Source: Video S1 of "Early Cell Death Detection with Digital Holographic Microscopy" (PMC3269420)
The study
The authors use digital holographic microscopy, a label-free method, to follow primary mouse cortical neurons (21–35 days in vitro, room temperature) given short pulses of L-glutamate with glycine, and compare the phase signal with later trypan blue viability tests.

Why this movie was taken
It belongs to an experiment that checked how long after glutamate the dye should be applied, with 3 min trypan blue immersions repeated every hour. It covers a control period and then a glutamate pulse at a concentration the authors call excitotoxic; the dose and the time of the pulse are not available here. Single panel, part of the field of view, 300 × 300 pixels. Grey level is quantitative phase shift (brighter is presumably larger), which depends on both cell thickness and the refractive index difference between cell and medium. There is no fluorescent marker. Uniform grey frames are dye-test periods with no phase measurement. The printed clock runs from 160 to 384 min; holograms were recorded at 0.1 Hz (one per 10 s). No scale bar.

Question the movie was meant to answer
Do the shape, size and phase of the neuronal cell bodies change over time before and after glutamate, and if so how and when?

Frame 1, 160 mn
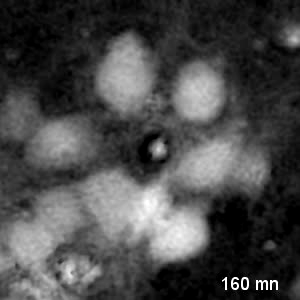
These are cortical neurons after three to five weeks in culture, old enough to have dense synaptic networks and abundant glutamate receptors. Each cell body holds its volume by balancing ion leaks against the Na⁺/K⁺ pump and cation-chloride cotransporters, and its packed proteins give it a higher refractive index than the medium. Phase therefore reports thickness multiplied by how concentrated the cytoplasm is.

Glutamate with glycine opens NMDA receptors, and glutamate also acts on AMPA/kainate receptors. In other work, Na⁺ and Ca²⁺ then enter, Cl⁻ and water follow, and the soma swells and dilutes, which can lower phase even as the cell enlarges. The experiment asks whether these neurons recover their volume or fail as Ca²⁺ overload and energy loss set in.

At 160 min, presumably in the control period, roughly ten somata look smooth, rounded to ovoid and high in phase, with no blebs or collapsed bodies among them, consistent with intact membranes and working volume control; this single frame cannot prove viability. Phase peaks where neighbours meet in the lower cluster, probably because cell bodies or thick processes overlap. Fine neurites are too thin to stand out from the faint mat between the cells. The small granular bodies are probably remnants of dead cells.

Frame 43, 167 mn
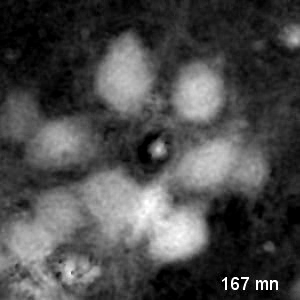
The neurons hold a steady volume and cytoplasmic concentration over these seven minutes. Each soma keeps its outline and roughly its phase level, including the drop-shaped and ovoid cells lying apart from the cluster and the high-phase cell at the cluster's edge, and none swells, blebs or shrinks. In other work, strong glutamate receptor activation changes soma phase within minutes, so this stability fits a control period in which ion pumping probably keeps pace with leak and spontaneous synaptic input. Phase alone could miss swelling whose dilution offset the added thickness, but the unchanged outlines make a large version of that unlikely.

The paler soma beside its elongated neighbour loses some of its granular texture. Organelle movement could do this, but the grain varies between moments without a matching change in the cell's size, so I would not read it as a response. This interval gives the baseline against which a glutamate effect can be judged.

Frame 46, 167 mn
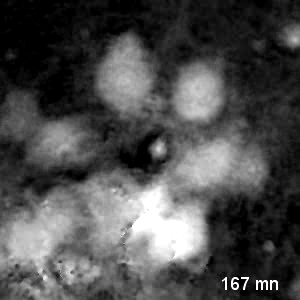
The neurons most likely have not changed physiologically here, although the lower cluster's phase climbs sharply within the same clock minute. The drop-shaped and ovoid somata and the elongated pair keep their outlines and nearly their phase, so these cells still appear to hold their volume. Glutamate in the bath would reach them all, and although neurons differ in receptor density and pump capacity, a response confined to one cluster would be surprising.

Within the cluster, the rise cuts across cell bodies along jagged, broken lines and spills into the area beside the high-phase cell, whose outer border barely moves. Water entry or loss should alter phase smoothly within each membrane, so an error in phase reconstruction is more likely, perhaps triggered by a solution change for a dye test, though that is a guess. Real swelling or shrinkage under this error cannot be excluded. If the cluster returns to its earlier form, that would favour the measurement explanation.

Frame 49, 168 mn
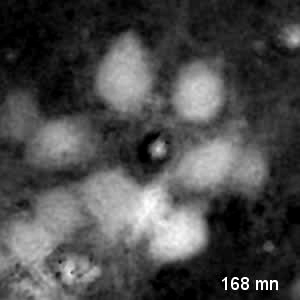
The neurons are still holding their volume, and the cluster's apparent phase surge has gone within about a minute. This is the return that the last note said would favour a phase reconstruction error. Each soma in the cluster again shows a smooth, continuous profile. The high-phase cell keeps the same outer border, and the phase peak is back where it meets its neighbour, as expected if cell bodies or thick processes overlap there. In other work, neurons that swell or shrink usually take minutes to restore their volume, because ions must be moved before water follows. A real volume change would therefore be unlikely to vanish this fast without displacing the membranes.

The drop-shaped, ovoid and paired somata also keep their size and nearly their phase, so nothing here suggests that glutamate receptors have been strongly activated. If a dye exposure or solution change caused the disturbance, which remains a guess, these cells came through it without lasting swelling, blebbing or collapse. The control baseline therefore still stands.

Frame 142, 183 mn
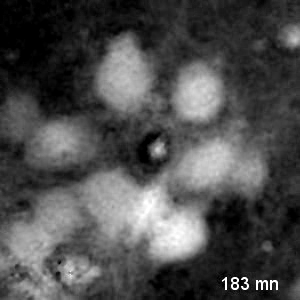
The neurons keep their volume and cytoplasmic concentration through another fifteen minutes. The ovoid cell, the elongated pair and the high-phase cell hold their outlines and nearly their phase, and none swells, blebs or collapses. Ion pumping is therefore probably still balancing leak and spontaneous synaptic input. The cluster also stays smooth with its peak where the cells meet, so its brief phase surge left no delayed swelling or shrinkage. This further supports a measurement error, and if that moment did include a dye exposure, it did no visible harm.

The drop-shaped neuron is a small exception. Its pointed end becomes slightly blunter and narrower at the shoulders late in the interval, while its body keeps its width and phase. If this end leads into a main dendrite, which is a guess, slow cytoskeletal remodelling or a slight shift of the process could explain it. Glutamate-driven swelling would be expected to involve the whole soma and its neighbours.

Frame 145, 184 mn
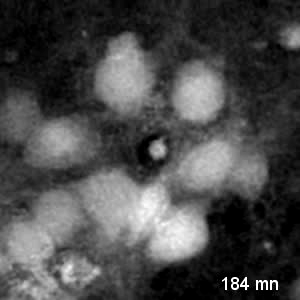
The neurons probably have not changed their volume or cytoplasmic concentration within this minute. Soma borders look crisper and phase falls slightly in the high-phase cell and the elongated pair, but the cell-poor area beside them darkens too. The granular remnants and the small particle near the high-phase cell also sharpen, and dead material should not respond to glutamate receptors. A shift in focus or phase baseline therefore explains the shared change better than water entry, although a small dilution of the cytoplasm could be hidden within it. No soma clearly enlarges, blebs or collapses.

The sharper view also changes how I read the drop-shaped neuron. Its narrow end now appears as a rounded lobe, separated from the soma by shoulders and a slightly higher-phase seam. This lobe could be a thick dendrite base or a small body overlapping the soma, so the earlier blunting may owe more to focus than to the cytoskeletal remodelling I suggested.

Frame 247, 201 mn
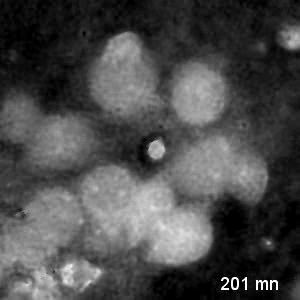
The neurons are now swelling and diluting together, the first convincing volume change in this movie and probably the start of the glutamate response. They hold steady through 195 min. After a gap in measurement of under a minute, phase is about 2-6% lower in most somata by 196 min, then falls continuously to 12-23% below baseline in most of them by 201 min while the cells widen. The drop-shaped soma broadens around its lobe, gaining about 15% in area, the elongated neuron rounds out toward the cluster, and the high-phase cell's outer border advances. The elongated neuron's paler partner and the pale soma beside the ovoid cell instead gain a little phase, so responses differ.

Phase summed over the drop-shaped cell stays within a few percent as its centre pales, as expected when water spreads the same protein over a larger volume. Focus shifts slightly across the gap, but the compact body and the granular remnants keep or gain phase, which argues against a baseline drop. In other work, glutamate brings in Na⁺, Cl⁻ and water, and phase falls (PMC4759786). The gap is too short for a 3 min dye immersion and might mark a solution change for the pulse, which is a guess. Swelling alone does not show death; no soma has blebbed or collapsed.

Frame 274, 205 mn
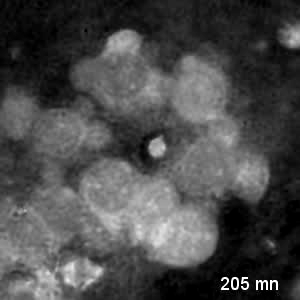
The neurons are now blebbing, so swelling has gone from a general widening to local failure of the surface. At about 202 min the drop-shaped soma and the ovoid cell push out rounded bulges. By 203-204 min these are distinct lobes and the elongated neuron bulges at its upper edge; the neuron across from the drop-shaped cell, the slowest to bleb, has a small bulge by 205 min. The high-phase cell expands smoothly with no clear bleb.

Most somata are now 20-39% below baseline phase, while the compact body and granular remnants change little, and the phase summed over the drop-shaped cell is conserved, so water entry explains the paling better than a focus shift or protein loss. The smooth, low-phase bleb on the drop-shaped cell probably holds dilute cytosol. In other work, neuronal bleb damage is membrane coming off its spectrin-actomyosin skeleton; calpain-cut spectrin marks it, though calpain may act more slowly than this (PMC3758302). Pressure on a weakened cortex is my guess here. Round contours inside several somata are probably nuclei. The drop-shaped cell's lobe stays high in phase as its soma pales, favouring a separate body or compartment.

The staggered onset suggests differing receptor load or pump capacity. Blebbing can reverse, so death is not yet shown.

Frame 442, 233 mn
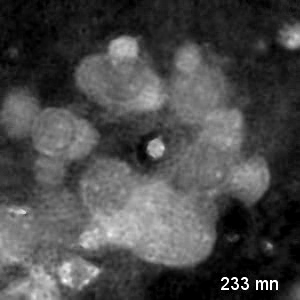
The fast dilution ends here: the neurons stop swelling, but they do not recover. Phase bottoms out at about 31-44% below baseline in most somata, mainly between 214 and 224 min, then holds or creeps up slightly, while the blebs persist. The neuron across from the drop-shaped cell fades while its bleb rounds into a distinct sphere, and the bulge below that soma enlarges. A further rounded bleb lies beneath the ovoid cell by 207 min; it may belong to that cell or to the soma beside the cluster, whose edge it first adjoined. The ovoid cell's round, probably nuclear, contour sharpens. The soma beside the cluster loses its clear outline, yet its phase stays well above its surroundings.

Phase summed over the drop-shaped cell, and over the opposite neuron with its bleb, changes by only about 2-6%. The membranes therefore still seem to hold most of their protein, and the paling is mainly dilution. The stable compact body argues against a baseline drop.

In the cluster, high-phase material gathers below the rounded soma by 210 min, then draws into a granular knob, perhaps as condensing cytoplasm or organelles. The high-phase cell's boundary with its neighbour fades, but this does not show fusion. In other work, 86% of neurons with an irreversible phase fall took up a death dye (PMC4759786), but whether this fall is irreversible is not yet shown.

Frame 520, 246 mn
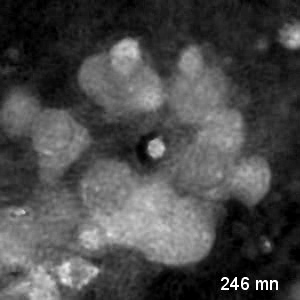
The neurons remain damaged and swollen, but water entry has paused and a little may be leaving: phase rises by about 2-9% in several somata while outlines draw in by a few percent. In the high-phase cell the phase gain is clearest, and its border retreats slightly. Background and compact body are steady, so this is not a baseline shift, although blurring at the borders could contribute. The gain is far short of baseline, so volume control has at best partly returned.

The ovoid cell changes most clearly. From about 242 min its side bulge narrows, and the bleb beneath it merges into a tapering base. A rebuilt actin cortex could pull blebs in, but that needs ATP; leakage lowering internal pressure is as likely, because its soma's phase hardly rises. Its round, probably nuclear, contour also becomes less distinct.

On the drop-shaped cell, the high-phase lobe gradually extends inward across the soma, keeping a sharp border, while the soma's far edge draws in slightly. The lobe therefore still looks like a separate compartment or overlapping body, perhaps carried by the sagging soma. The cluster's granular knob rounds up. Death remains unproven.

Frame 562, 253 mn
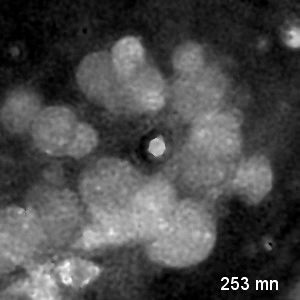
The neurons remain swollen and have not recovered their volume, but their blebs look different after a gap of nearly seven minutes with no phase measurement, a dye-test period. Everything new here happened out of view, so its pace and order are unknown, and solution flow could have helped. The ovoid cell changes most: its tapering base is gone, leaving a rounded soma with a distinct side lobe and a faint round body below. The base may have pinched off, drawn in or emptied. Another rounded bleb, on the neuron across from the drop-shaped cell, broadens while the phase summed over cell and bleb does not fall, so membrane still encloses its contents.

The drop-shaped cell's lobe now reaches farther across its pale soma with a sharp edge and lower peak phase, so it has spread rather than condensed, again favouring a separate compartment or overlapping body.

A crease reappears between the high-phase cell and its neighbour, further evidence against fusion. The nearby particle and granular remnants also look sharper, so focus probably explains some of the clearer borders and grain, including the pale soma outlined beside the cluster. Soma phase is otherwise little changed, so the dye test itself caused no new wave of dilution. Membrane integrity, and therefore death, remains unresolved.

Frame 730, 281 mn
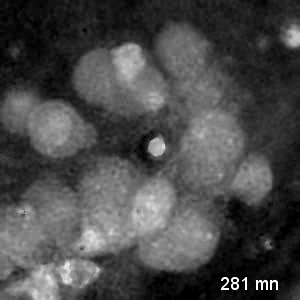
The neurons are swelling again, slowly and unevenly. The neuron across from the drop-shaped cell shows this best: its rounded bleb inflates steadily into a large, smooth, pale ovoid while the soma beneath fades. Phase summed over bleb and soma stays within a few percent, so the soma's contents are probably draining into the bleb rather than leaking out. With pumps failing, trapped protein and leaked-in ions would draw water in.

The ovoid cell rounds up and widens from about 267 min as its side lobe fades into it, leaving a higher-phase disc, probably the nucleus, inside a paler rim. The elongated neuron's large upper bulge likewise merges with its soma into one rounded body.

In the cluster, the high-phase cell broadens slightly and loses about a tenth of its phase, unveiling a sharply bordered oval body where the cells meet. The peak I attributed to overlap may therefore be a separate soma or a dense nucleus. The drop-shaped cell's lobe slides farther onto the pale soma and its peak phase rises modestly without a clear loss of size; slight condensation or a thicker overlap with the soma would both do this. No soma regains its baseline phase; death remains likely but unproven.

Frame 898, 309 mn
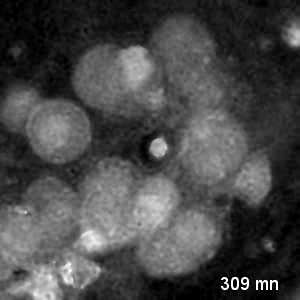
The neurons are still swelling slowly, and the cells are giving up what remained of their shapes. The ovoid cell absorbs its side lobe by about 291 min, then expands by roughly 7% in width into a nearly perfect sphere around its higher-phase, probably nuclear, disc. A cell whose cytoskeleton no longer holds its form rounds up under internal pressure, so its membrane probably still retains macromolecules, even if ions leak through it.

The neuron across from the drop-shaped cell instead loses the constriction between bleb and soma, becoming one broad, pale body. Its contents are probably mixing and diluting; its summed phase hardly falls, so little protein can have left it yet.

The drop-shaped soma rounds while its high-phase lobe shifts toward that neighbour, loses some phase and blurs at its inner edge, so any condensation of the lobe has not continued. In the high-phase cell, a rounded zone, perhaps the nucleus, emerges as the surrounding cytoplasm pales.

No soma recovers its volume or ruptures abruptly; death is likely but unproven.

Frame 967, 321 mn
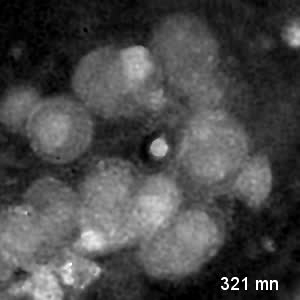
The neurons keep swelling, but only slowly, and the clearest change is that cytoplasm and probable nucleus are becoming more distinct. The ovoid cell stays spherical and widens slightly, while its higher-phase disc shrinks a little and stands out more from the paler rim. The cytoplasm is probably still taking up water while the nucleus, held by lamina and chromatin, resists or condenses. Phase cannot separate a denser nucleus from one standing in a thinner, more dilute surround.

The high-phase cell's rounded, probably nuclear, zone also becomes clearer as its outer border edges outward. The oval body beside it softens at its edge, leaving a brighter core, so it too may be diluting around a nucleus.

The drop-shaped cell's lobe loses its tail and becomes a compact block with a sharper edge, which again favours a separate body or compartment over material mixing into the soma. Its neighbour broadens only slightly and remains pale. No volume recovery or sudden rupture is visible, and death remains unproven.

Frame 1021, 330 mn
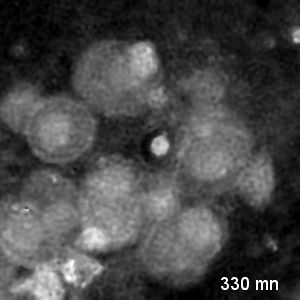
At least one neuron has lost containment or come away, but it did so out of view: no phase was measured for nearly all of these nine minutes, a dye-test period. The broad, pale body opposite the drop-shaped cell was present before the gap and is gone after it, leaving only a faint, rounded remnant beside the next soma, perhaps its nucleus or residual cytoplasm. Phase summed over its territory is about a third lower, after staying nearly constant until the gap, so its contents left suddenly compared with its earlier slow swelling. Its membrane probably ruptured after long inflation; handling or flow during the dye test could also have burst or detached it. The compact body keeps its phase, so a baseline shift cannot explain this.

In the cluster, the oval body is about a quarter lower in phase across the same gap and its surround has faded around a smaller core, probably a nucleus losing its cytoplasm by leakage or abrupt dilution. The ovoid cell remains spherical and is slightly wider around its disc; focus has changed, so the fine rings in its rim may be diffraction, not new structure. The drop-shaped cell's lobe has moved toward the soma's edge, elongated and blurred inward.

For the vanished cell body, survival is now very unlikely; the others still await dye evidence.

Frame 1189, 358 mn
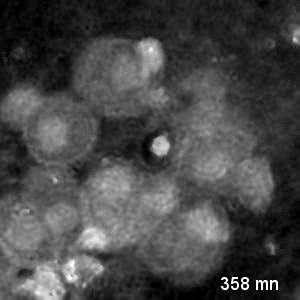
The neurons keep diluting without recovering their volume, and their probable nuclei lie off centre within the swollen cells. The ovoid cell's disc was already off centre; it shifts only slightly farther from the drop-shaped cell while the whole cell widens by about 6%, leaving a broad, pale stretch of cytoplasm on its other side. The high-phase cell's rounded zone moves more clearly toward the outer edge, keeping its area, as the surrounding cytoplasm loses about 15% of its phase. Degraded actin and microtubules would no longer hold a nucleus in place, so it could settle or be pushed by uneven swelling; that is my guess.

The drop-shaped soma reveals its own faint rounded zone, probably its nucleus, clearest by 353-358 min. Its high-phase lobe narrows, gains phase and shifts outward past the soma's edge, favouring a separate body or compartment over the soma's nucleus.

The soma beside the lost cell blurs around a smaller core, but the phase summed over it and its partner hardly changes, so spreading or blurring explains this as well as protein leakage. The compact body stays stable. The ovoid cell's rim rings fade, consistent with diffraction. No further cell vanishes; death in the others is likely but unconfirmed.

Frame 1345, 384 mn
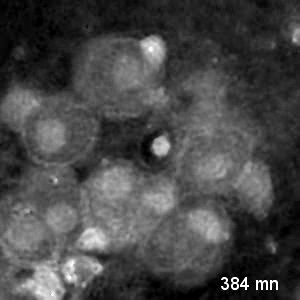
The neurons are close to a static end state: still swollen and dilute, with no soma regaining its baseline phase and no further cell lost over 26 minutes. Some slow change continues. The ovoid cell's probable nucleus keeps its size and edges slightly farther off centre at about its earlier pace, standing out a little more because the cytoplasm around it pales. The high-phase cell's cytoplasm loses another tenth of its phase around its own off-centre zone. The drop-shaped cell's rounded zone also clears gradually, supporting its reading as the nucleus. Water and ion gradients have probably largely run down, while chromatin keeps the nuclei denser than their surroundings.

The main change is in the drop-shaped cell's high-phase lobe. Its lower tail withdraws from about 366 min, and it gathers into a compact bead on the soma's edge. This further favours a separate body or compartment. Condensation is possible, but rounding into a thicker body would also raise peak phase.

The faded soma beside the lost one shows little directed change. This lasting failure of volume control fits excitotoxic death: in other work, 86% of neurons with an irreversible phase fall took up a death dye (PMC4759786). Intact outlines do not prove intact membranes, and only dye uptake would settle viability here.

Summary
Neurons hold their volume by balancing ion leak and receptor currents with pumping and cotransport. Phase reports thickness multiplied by how concentrated the cytoplasm is. From 160 to 195 min the somata kept their outlines and nearly their phase, apart from a brief reconstruction error at 167 min.

From about 196 min, just after a gap of under a minute, most cells widened and lost phase continuously, probably because glutamate receptor currents drew in Na⁺, Cl⁻ and water. Blebs formed from about 202 min. Phase bottomed out at roughly 31–44% below baseline, mostly by 214–224 min, then crept up slightly in several somata. Phase summed over the drop-shaped cell barely changed, so the loss was mainly dilution. From about 253 min swelling resumed slowly, and several blebs merged into their somata, which rounded up by 309 min. One inflated, pale body disappeared during an unmeasured dye-test period between 321 and 330 min, leaving a faint remnant.

Higher-phase discs, probably nuclei, then stood out off centre in pale cytoplasm. By 384 min change was slow and none had regained baseline. Lasting loss of volume control fits excitotoxic injury, but membrane failure was not tested in these frames.

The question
Yes: shape, size and phase all change, and the change is lasting. Cell bodies are stable through 195 min (compare 160 and 183). From 196 to 201 min most enlarge and lose phase, by 202–205 min they bleb, and at 233, 309 and 384 min they remain swollen and paler, many rounder, with only partial phase recovery in some. Responses differ between cells.

The movie answers the description clearly but the cause only partly. The onset falls at 195–196 min, but the pulse time is unknown, so the delay after glutamate cannot be measured. The onset gap is too short for a 3 min dye immersion, and the long gaps at 247–253 and 321–330 min were followed by no comparable field-wide fall in phase, so a dye effect is unlikely; those cells were already swollen, so it is not excluded. The stable compact body argues against a baseline shift. Viability is not shown, although in other work 86% of neurons with an irreversible phase fall took up a death dye (PMC4759786).

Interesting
1. Probable nuclei stand out only as cytoplasm pales, clearly by 309–384 min, and sit off centre, drifting slowly in the high-phase cell. The nucleus may condense, or merely persist while cytoplasm dilutes and the cytoskeleton fails. I am fairly sure of the pattern, not of the cause. A live DNA dye with refractive index tomography, plus actin and tubulin labels, would separate these.

2. Swelling comes in two stages: rapid dilution with blebbing, then, after a pause with slight phase recovery, slow rounding in which blebs merge into the soma. In the neuron whose body later vanished, summed phase stayed nearly constant until the 321–330 min gap, then fell by about a third, suggesting retention followed by sudden loss. The first stage may reflect receptor currents, the second pump failure with trapped protein. I am moderately sure of the stages and unsure of the mechanism. NMDA receptor blockers added before or after blebbing, with ATP and membrane-integrity reporters, would test this.

3. The elongated neuron's paler partner and the pale soma beside the ovoid cell did not join the early phase fall; they gained about 10–20% while their neighbours lost up to 44%. They may have fewer receptors, may be glia (similar cultures are about 93% neurons, PMC4759786), or may have been compromised already. I am fairly sure of the difference; identity is a guess. Calcium imaging, then NeuN, GFAP and GluN1 staining of the same cells, would help.

